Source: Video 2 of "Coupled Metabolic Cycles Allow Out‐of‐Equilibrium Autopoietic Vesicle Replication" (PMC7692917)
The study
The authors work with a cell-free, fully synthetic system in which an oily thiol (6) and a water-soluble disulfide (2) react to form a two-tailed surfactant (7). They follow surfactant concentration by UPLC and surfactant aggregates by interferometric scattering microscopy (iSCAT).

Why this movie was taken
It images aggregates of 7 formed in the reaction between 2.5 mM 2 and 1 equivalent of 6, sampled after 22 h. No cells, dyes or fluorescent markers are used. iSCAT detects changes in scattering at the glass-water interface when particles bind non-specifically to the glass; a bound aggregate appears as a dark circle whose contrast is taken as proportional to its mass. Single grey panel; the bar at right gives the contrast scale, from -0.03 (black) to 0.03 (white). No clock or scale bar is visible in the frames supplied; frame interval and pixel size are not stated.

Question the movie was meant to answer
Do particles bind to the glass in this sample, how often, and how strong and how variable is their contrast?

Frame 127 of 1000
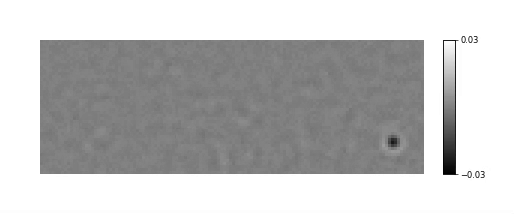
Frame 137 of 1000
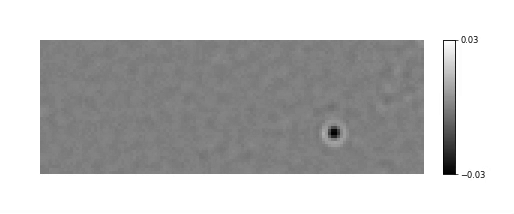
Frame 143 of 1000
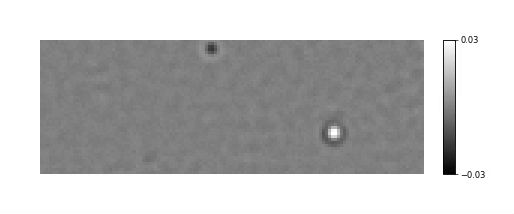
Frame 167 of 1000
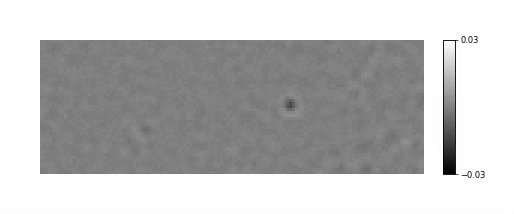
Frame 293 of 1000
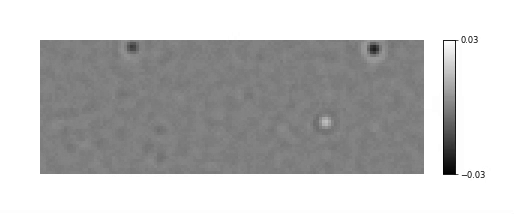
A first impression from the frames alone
One site keeps capturing aggregates and gives back much less than it takes, as if a composite aggregate were growing on the glass. Seen: at least seven landings fall on one spot. Those in the supplied frames (29, 167-172, 286, 827) overlap to within about a spot core. Recorded peaks run from roughly -0.01 to beyond -0.03, but losses there are fewer and smaller (199-200, the lingering mark at 295-305, 457, a trace near 840). Inference: summed gain exceeds summed visible loss several-fold, so either material of 7 accumulates on a bound aggregate or the site empties too slowly for a difference image to show. Accretion would mean that bound surfactant captures surfactant, an early step in clustering or fusion, rather than merely sticky glass. The lingering loss at 295-305 lasts longer than one abrupt step should, which fits slow shedding or relaxation after the 287 landing.

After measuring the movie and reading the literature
One sticky spot keeps collecting surfactant particles
In one movie, one spot on the glass caught surfactant particles seven times and kept about 60% of the signal they brought, while 46 other bound particles caught newcomers no more often than chance, so the spot is more likely an unusual patch of glass than a sign that these particles grow on one another.

What cannot be tested here comes first: the cause. That needs raw camera frames, the glass before the first landing, or coated glass, and there is one site in one movie.

Aggregates of surfactant 7 stick to bare glass, and each arrival appears as a dark spot that fades as the running difference moves on. The first reader saw one place hit repeatedly and proposed a composite growing there.

The repeated hits are real. Seven of 72 detected landings fall on one spot, with six repeats where 0.12 were expected. A difference movie can be summed in time to recover a relative version of the raw signal the reader asked for. At this spot the sum rises in steps and stays up, to 0.29 against a field scatter of 0.02; one clean landing elsewhere is 0.05. Two other spots in the field take repeated visits and return to zero after them, a third nearly so, and an injected slow loss is recovered. So signal accumulates here, and hidden emptying is unlikely.

Two results go against the reader. First, the losses are not small: about 40% of the summed gain is lost, whatever aperture is used, while a typical landing in the movie keeps 95%. Some losses lie about two pixels from the landing points. Shedding, spreading or rupture would each fit, and none was tested; rupture of lipid vesicles on bare glass is proposed in PMC9650645, the nearest paper opened. Second, bound surfactant does not generally capture surfactant. Of 46 other stable aggregates, none received a later landing within 3 px (1.1 expected) and four did within 5 px (3.0 expected); in the neat-surfactant movie 12 hits fell near 94 aggregates against 15.6 expected. A weak effect is not excluded. Hits at the spot also do not speed up as signal builds: 3, 3, 0 and 1 per quarter, though seven events are few.

One exceptional place on patchy glass is therefore the simplest reading, but it is inferred. The landings scatter by about 0.7 pixel, more than at two revolving spots, which fits a patch or a seed some tens of nanometres wide. The revolving spots empty fully, so they are not the same behaviour. An unusual seed remains possible for this one object.

The paper neither reports nor plots this. Fig 3 and Figs S5.1 and S5.2 show an image, counts and contrast distributions, and the supplement excludes shared spots by landing rate. What is new is small: one accumulating site, described beside sites that refill and empty, which could add non-random counts to a landing tally (inference).

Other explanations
1. Seed (about 20%): the first aggregate, or a foreign seed such as leftover oily thiol, captures later ones. For: the trace is flat until landing 33; landing points are spread; losses are off-centre. Against: 0 of 46 other stable aggregates capture within 3 px; only about a third of landing 33's signal remained when the next arrived; no acceleration. Not excluded for this one object.

2. A refilled sticky point that empties unseen (about 5%). Against: summed signal stays up, revolving sites return to zero, and injected slow losses are recovered. Loss below the video codec's threshold is not fully ruled out.

3. One tethered or flattening object changing height or shape, so that contrast is not mass (about 8%). For: partial bright relaxation after several landings; contrast is not linear in size. Against: seven abrupt same-sign steps; oscillation should give both signs.

4. Chance overlap, drift or encoding artefact (<2%). Against: P 4e-9; revolving sites hold position; events last about one averaging window.

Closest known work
NEAREST, opened: PMC9650645, iSCAT of proteins and lipid vesicles on bare and perfluoroalkane-coated glass. On bare glass vesicle desorptions are 16% of adsorptions and many vesicles are said to rupture. Same: irreversible landing and fewer losses than gains on bare glass. Left as new: one site with seven landings, a summed staircase, and about 40% partial give-back, beside sites that empty fully. In the passages read it gives population counts only.
PMC11342371 (opened): engineered ~32 nm holes in PEG that admit landings in mass photometry. Same: nanoscale patches decide where particles land; differs: deliberate patches, proteins.
PMC12875028 (opened): sorts mass-photometry events into binders, unbinders, neighbours, rollers and wobblers; differs: no repeated capture at one spot in the passages read.
PMC8289281 (abstract only): protein mass growing on single surface-bound vesicles; differs: specific protein binding.
PMC8277846 (abstract only): site-dependent and cooperative adsorption on single gold particles.
The authors' earlier micelle iSCAT papers (refs 27, 28) were not found in the search and not read.

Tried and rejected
First centroids used a search box starting at the site, cutting off y; redone in checks. The first site trace was centred 4 px low for the same reason. Summing without removing the field offset gave a common drift of 0.07. DBSCAN sites in Video 1 chained diffraction rings and were dropped. A strict Gaussian filter lost clipped landings (35 of 72 kept) and showed only 4 landings at this site, no more than at (300,150); it was used for pair ratios and position precision only. Accelerating capture was tested and not supported. A sideways shift as the cause of the 40% loss was tested and not supported. The variance F-test in a check used approximate degrees of freedom and is not relied on. At 5 px and the highest detection threshold off-site hits are 4 against 2.1 expected, so weak capture by ordinary aggregates is not excluded.

